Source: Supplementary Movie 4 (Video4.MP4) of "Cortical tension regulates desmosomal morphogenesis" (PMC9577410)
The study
The authors use low doses of drugs that act on the actomyosin system in cultured epithelial cells (human HaCaT keratinocytes and canine MDCK cells) and measure the turnover of proteins in desmosomes, the cell-cell junctions that anchor keratin filaments.

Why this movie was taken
To watch the actin cytoskeleton of living HaCaT keratinocytes under two of these drugs. Cells express Actin-mApple (shown in grey), which labels filamentous actin and also non-filamentous actin in the cytoplasm. Left panel: 0.2 µM latrunculin B, an inhibitor of actin polymerization. Right panel: 4 µM para-nitro-blebbistatin, a myosin II inhibitor. Both panels begin untreated; drug is added after about 20 min and recording continues for about 40 min. Each frame is a maximum intensity projection of the 5 lower confocal planes (z = 0 to 1.4 µm). The printed clock runs from 00:00 to 59:30 min:s, about 30 s per frame. Scale bar 10 µm.

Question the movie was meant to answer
What does the actin cytoskeleton look like before and after each drug is added, and how do the two treatments compare?

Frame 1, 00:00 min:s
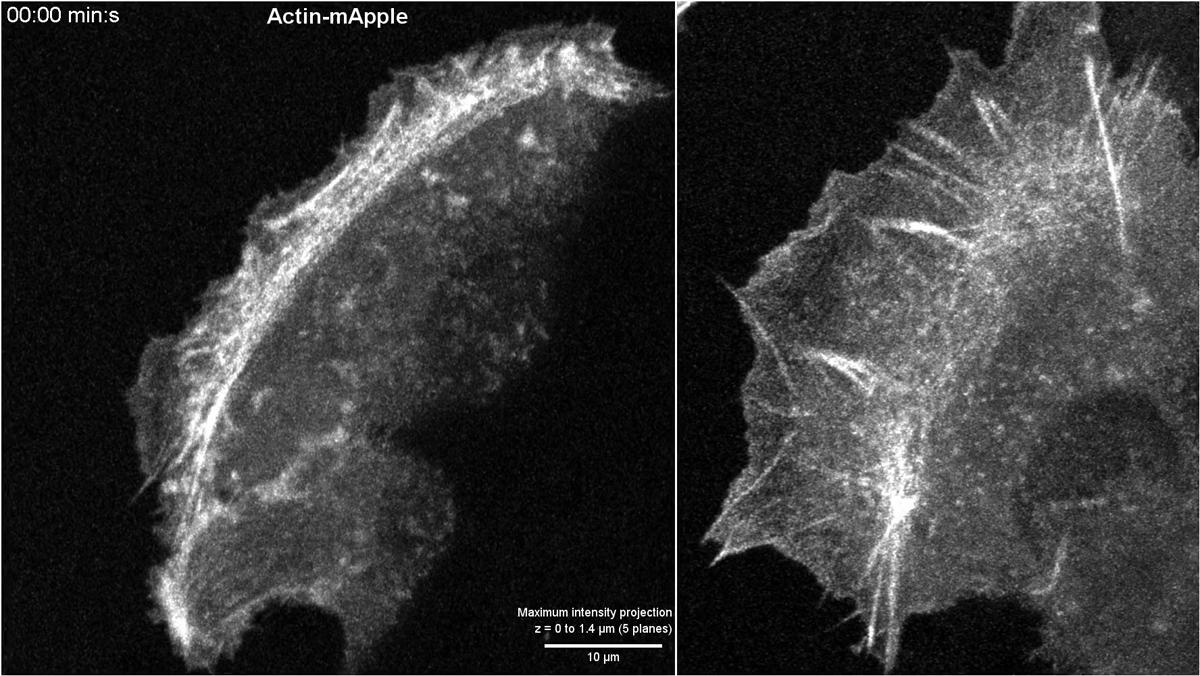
These HaCaT keratinocytes are still untreated, and their actin is organised for both protrusion and pulling. Actin filaments normally turn over constantly: monomers add at barbed ends to push the membrane outward, while myosin II slides filaments in bundles past each other, putting them under tension that is passed to the substrate through focal adhesions and to neighbours through junctions. The experiment will attack these two activities separately, with latrunculin B sequestering monomers so that filaments cannot be replenished, and para-nitro-blebbistatin blocking the myosin motor while leaving polymerization itself available.

The cell destined for latrunculin has gathered its filaments into a thick arc of parallel bundles behind its free edge, probably contractile, fronted by a thin, ruffled lamella with short spikes. The cell destined for blebbistatin instead builds separate straight bundles, many running toward the edge, where they probably end at adhesions; its margin curves inward between pointed corners, as expected of an edge under tension, though one frame cannot measure force. Actin-mApple also gives a diffuse and punctate cytoplasmic signal, part of it non-filamentous actin. Because the two cells start with different architectures, each must be judged against its own baseline.

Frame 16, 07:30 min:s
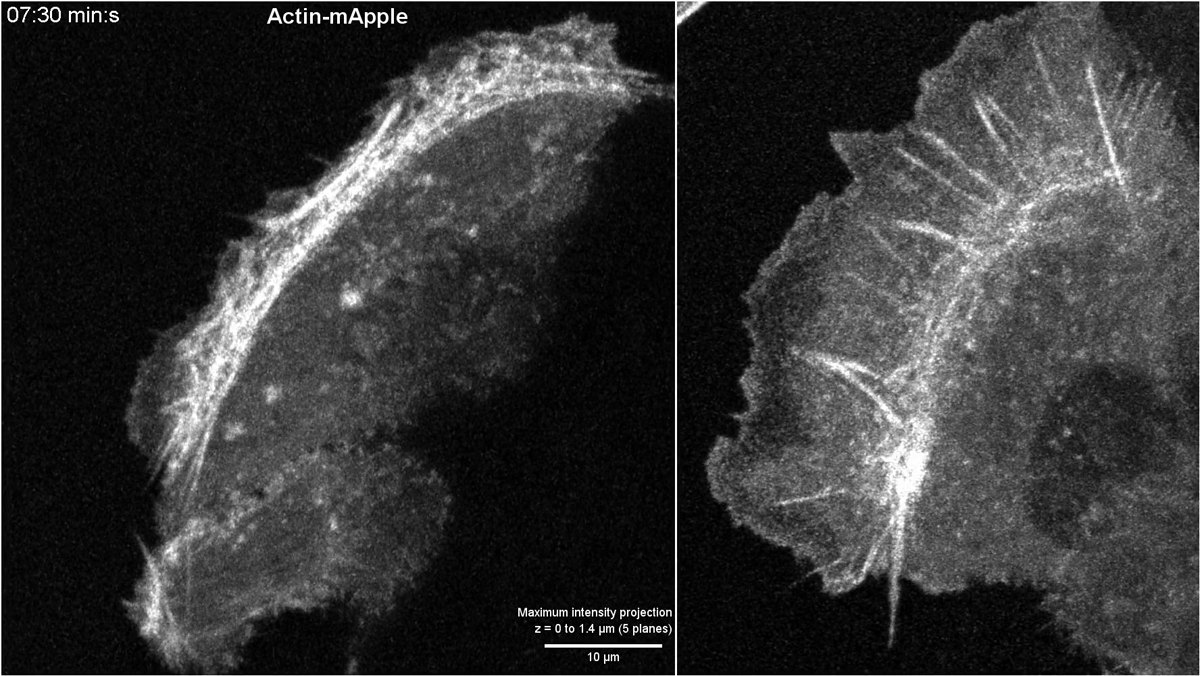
Still without drug, both cells keep their main actin bundles while remodelling the edge around them. In the cell destined for blebbistatin, the margin switches within a minute or two between spiky, inward-curved stretches and broad, rounded lobes, ending as a fuller sheet. This fits bursts of branched-actin assembly alternating with retraction, so the inward-curved margin I linked to tension was one passing phase and weak evidence for it.

Behind that edge, the radial bundles largely hold their places, as substrate-anchored fibres would. Their inner ends now meet a more distinct curved band of actin, while the parallel strands at the lower side draw together into one main bundle. Myosin II probably gathers filaments into this band, as it does in transverse arcs of other spreading cells, but myosin is not labelled here. The latrunculin-side cell retains its thick arc while its thin fringe ruffles. Edge fluctuation alone therefore cannot be taken as a drug effect later.

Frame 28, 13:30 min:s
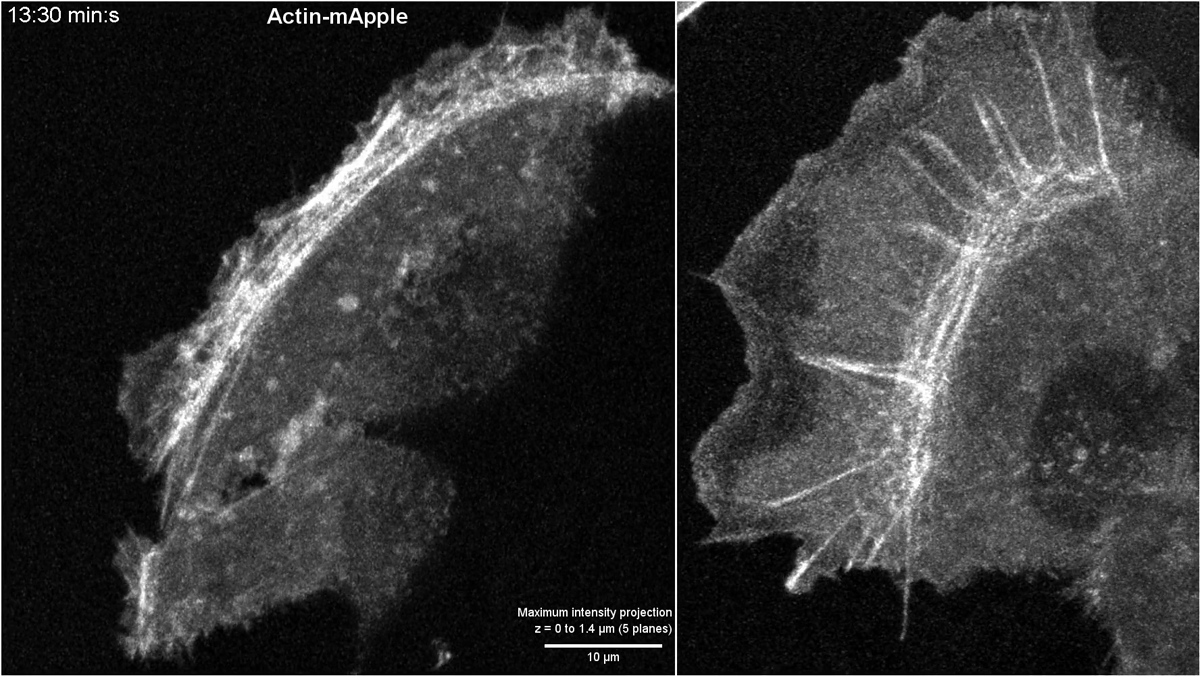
In the still-untreated cell destined for blebbistatin, the bundles and the arc are becoming one linked network that moves slowly inward. The curved band resolves from a diffuse strip into several distinct parallel strands, which drift toward the nucleus at roughly 0.2–0.3 µm/min from about 10:00, as transverse arcs do in other spreading cells (PMC7109629). The dense convergence at its lower side loosens, so the single main bundle I described there was temporary. The forked radial bundle keeps its outer tip in place as its arms close together and its inner end swings along the arc, as expected if an adhesion holds the tip and the flowing arc repositions the rest. Below it, a short fibre lengthens inward to the arc within about three minutes, and new bundles appear near the edge. The margin becomes scalloped again. Actin puncta flare around the nucleus from about 09:30 and then decline; their identity is unclear.

The latrunculin-side cell also narrows its arc into fewer, cleaner strands, but these barely move. A gap opens where it meets what is probably a neighbour, with actin gathering beside it. Bundle tidying therefore occurs without drug.

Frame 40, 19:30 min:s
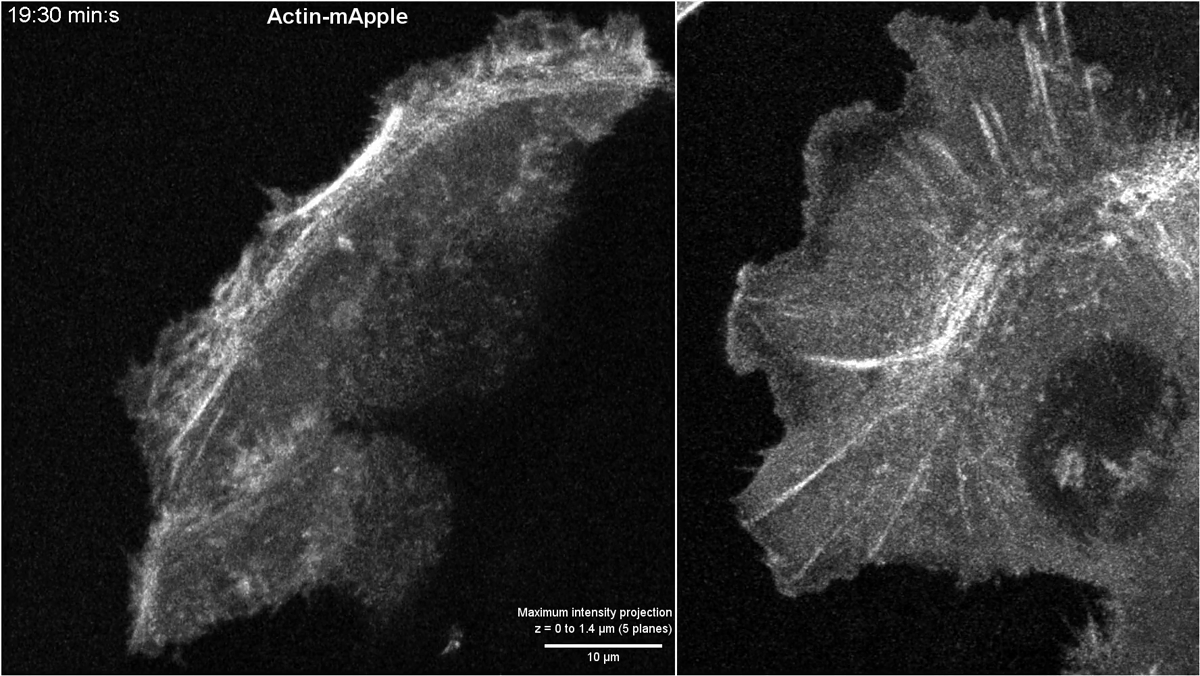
In the blebbistatin-side cell, the actin network tightens. Until about 19:00 the arc's strands keep drifting inward and merge into a denser band while its lower end thins, and the forked bundle closes into one fibre bending smoothly into the arc, probably as myosin gathers filaments. In other cells, too, arcs fuse as they flow toward the centre (PMC7109629). The perinuclear puncta, whose decline proved temporary, return.

In the last 30 seconds the lower arc seems to vanish while dense actin appears beyond its upper end. A higher focal plane explains this better than disassembly: the thin fibre projecting below the lower margin disappears at the same moment, the nucleus stands out more sharply, and fine edge detail softens in the other cell too. The stage was probably disturbed around drug addition, so this frame says nothing about myosin.

In the latrunculin-side cell, the fringe ahead of the arc has opened into a lacy mesh with dark gaps by 17:00–19:00, before any drug. The gap to the neighbour closes, while the arc loosens into separate oblique strands below a strengthening edge bundle.

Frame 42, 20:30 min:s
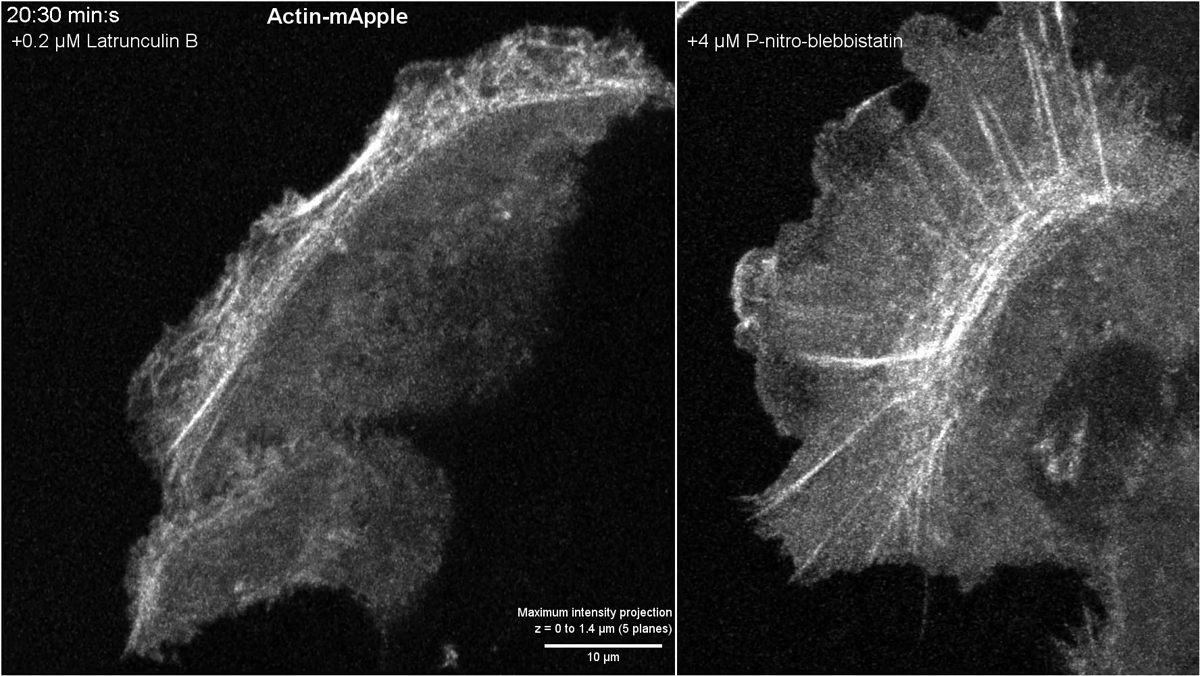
Both drugs are now present, but neither has visibly dismantled a bundle. In the latrunculin-side cell, the fringe is still the lacy mesh seen before addition, so it cannot be read as a response, although several edge spikes shorten. Branched networks and spikes depend on rapid monomer addition, so they would be expected to fail first; in fibroblasts a low latrunculin dose removes lamellipodia while sparing large bundles (PMC3396643). Here the arc and edge bundle persist as long, continuous strands, yet their brightest parts have already dimmed by about a tenth relative to the rest of the cell. That may be the first sign that bundled filaments are not being replenished.

In the blebbistatin-side cell, the arc and its radial bundles are complete again by 20:00, as expected once focus returned. Lobes still form at the margin, so myosin inhibition has not visibly changed the network yet. The perinuclear puncta drop from nearly 50 to fewer than 20 by 20:30; medium exchange, a lasting small focus change or the drug could each explain this.

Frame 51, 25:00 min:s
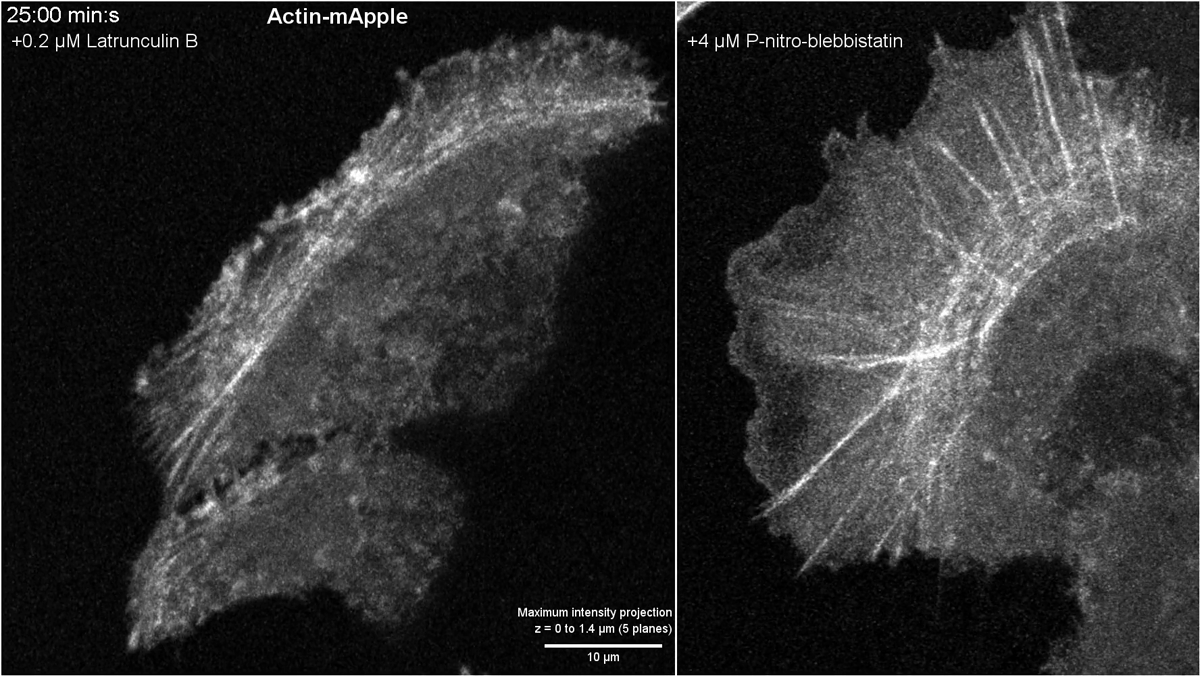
Both drugs now coincide with loosening of the arcs. In the latrunculin-side cell, the arc and edge bundle dim by about a fifth relative to the cell, and the arc's inner strands, almost still before drug, slide inward at about 0.4 µm/min, so the arc splays and becomes grainier. Bundled filaments are therefore affected within minutes, not only the edge; loss of filaments or of crosslinks could let strands yield to remaining contractile pull. The lacy fringe gives way to fine short spikes and bright edge foci, probably aggregates or remnants of filaments that are not being replenished, and the cytoplasm turns mottled. The gap to the neighbour reopens, crossed by thin bridges, suggesting altered contact; it also opened before drug.

In the blebbistatin-side cell, the arc loses compaction from about 21:00: its dense band spreads into several thinner, separated strands, and inner ends of some radial bundles show across it. Weaker myosin gathering would produce this, yet the strands still move inward at about 0.3 µm/min, as before drug, so flow has not stopped. The radial bundles persist. The margin's bright rims subside and its notches partly fill, but the visible sheet covers about a tenth less area than at 18:00, so it is not spreading further.

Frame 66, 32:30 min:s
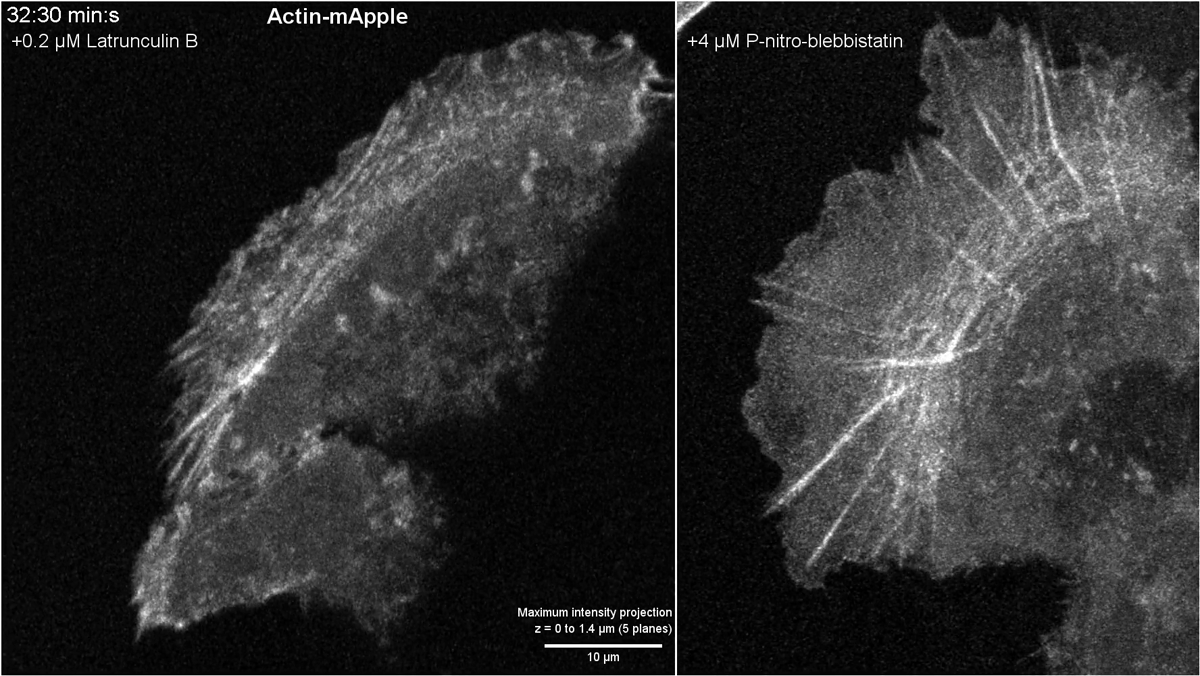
The latrunculin-side arc, already dimming, now comes apart unevenly. Its contrast with the rest of the cell falls to about 60% of the pre-drug level, mostly before 28:00, as its upper stretch becomes faint and granular while its lower end keeps short, bright parallel bundles, perhaps stabilised by adhesions. This fits loss of filaments whose monomer supply is limited, although finer oblique bundles still line the free edge, so low-dose latrunculin has not abolished filament organisation. The free edge beside the lower bundles withdraws by roughly 3 µm, whereas the margin on the arc's inner side, at its far end, bulges outward by a similar distance, perhaps because a weaker arc restrains it less. Larger actin clumps appear in the cell body, perhaps collapsed filaments. The gap to the neighbour largely closes, so it was not a lasting loss of contact.

In the blebbistatin-side cell, the sheet withdraws further, most deeply in a notch between its upper lobes, until its visible area is nearly a fifth below that at 18:00. Weaker edge attachment could cause this; strong myosin inhibition turns lamellipodia into unattached ruffles in fibroblasts (PMC3396643). The arc stays continuous but as loose, separate strands. The diagonal bundle loses its clear link to the horizontal one, which now meets the arc at a sharp kink, while anchored outer segments persist.

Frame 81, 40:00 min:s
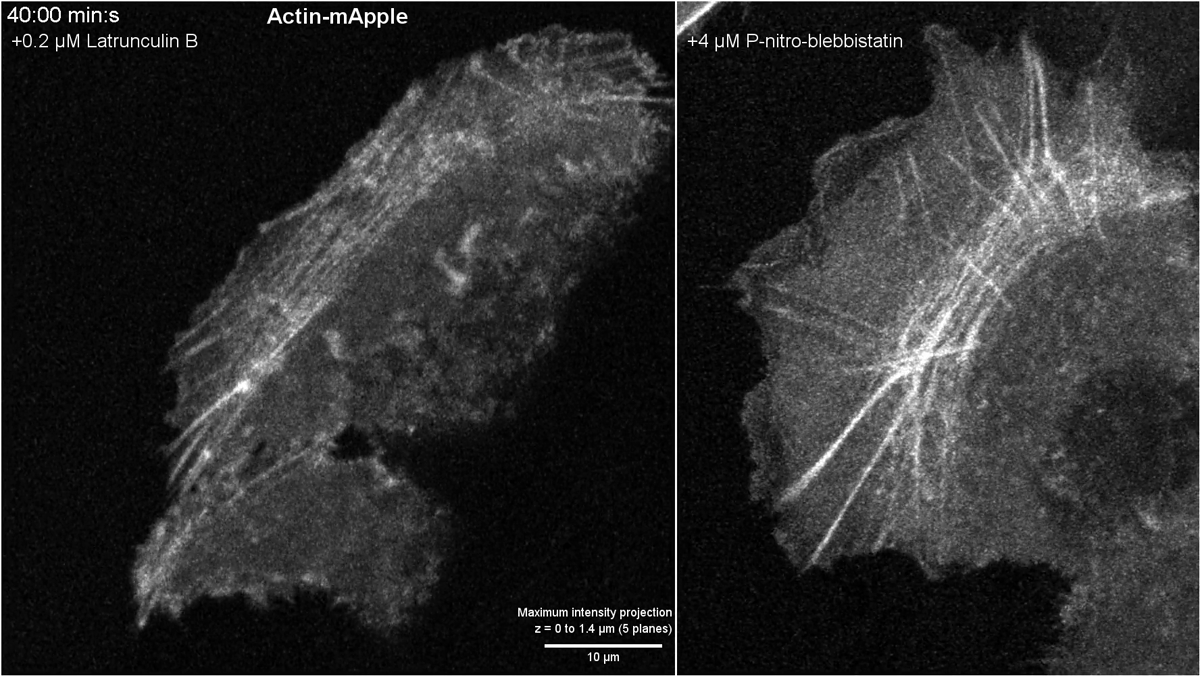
Under both drugs the bundled actin is now reorganising rather than steadily falling apart. In the blebbistatin-side cell, the arc's loose strands become brighter, more continuous and better aligned from about 36:00. The diagonal bundle also rejoins the horizontal one, and by 40:00 several fibres converge at a bright junction on the arc. The loosened connections I attributed to weaker myosin pulling were therefore reversible. Meanwhile the strands' inward drift slows to about 0.15 µm/min, roughly half its earlier rate, as reduced motor activity would predict. Residual motor activity, with crosslinking, could still align filaments. The margin regains part of the area it lost, while continuing to fluctuate.

In the latrunculin-side cell, the upper arc stays granular until about 37:30, then shows long parallel strands again, while thin bundles form at its far end. The arc remains dimmer than before drug, but enough monomer probably remains for bundle assembly or realignment, though a small focus change could sharpen both networks. Larger, curved actin clumps still gather in the cell body, perhaps merging aggregates. The gap to the neighbour reopens, bordered by an actin line, so contact remains unstable.

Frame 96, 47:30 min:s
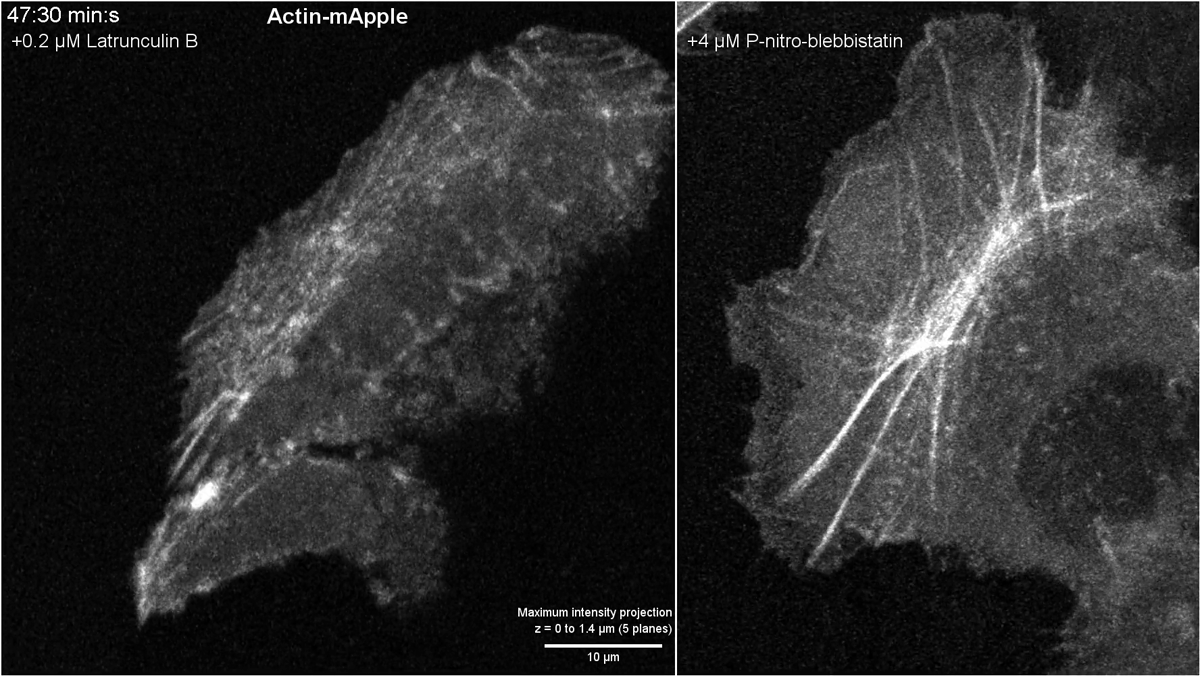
The two arcs now diverge: under blebbistatin the filaments gather into one cable, while under latrunculin the arc loses its continuity again. In the blebbistatin-side cell, the separate strands merge gradually from about 42:30 into a dense, straighter bundle, with radial fibres feeding into both ends. The inner strands have nearly stopped moving in much of the arc, so outer strands still arriving probably pile onto them. Residual myosin activity, crosslinking or both could do the rest; low dose does not prevent compaction, and the loosening at 25:00 was weak evidence for lost myosin gathering.

In the latrunculin-side cell, the long strands turn grainy and mesh-like, and by 46:00 the lower bundles end in bright foci, largely detached from the arc. A focus that forms near the free edge by 42:00 travels about 7 µm along the arc toward the lower bundles by 45:30, at roughly 2 µm/min, then fades. A locally broken bundle reeled in by remaining contractility would behave this way, though myosin is not labelled. A larger focus appears at 47:00 just beyond the lower bundles' tips, in the neighbour's narrow end. The curved clumps break into thinner pieces, so they were not simply merging aggregates as I suggested; they may be ruffles. The neighbour's lower edge withdraws into a smooth arch between persistent corners, suggesting contractility remains.

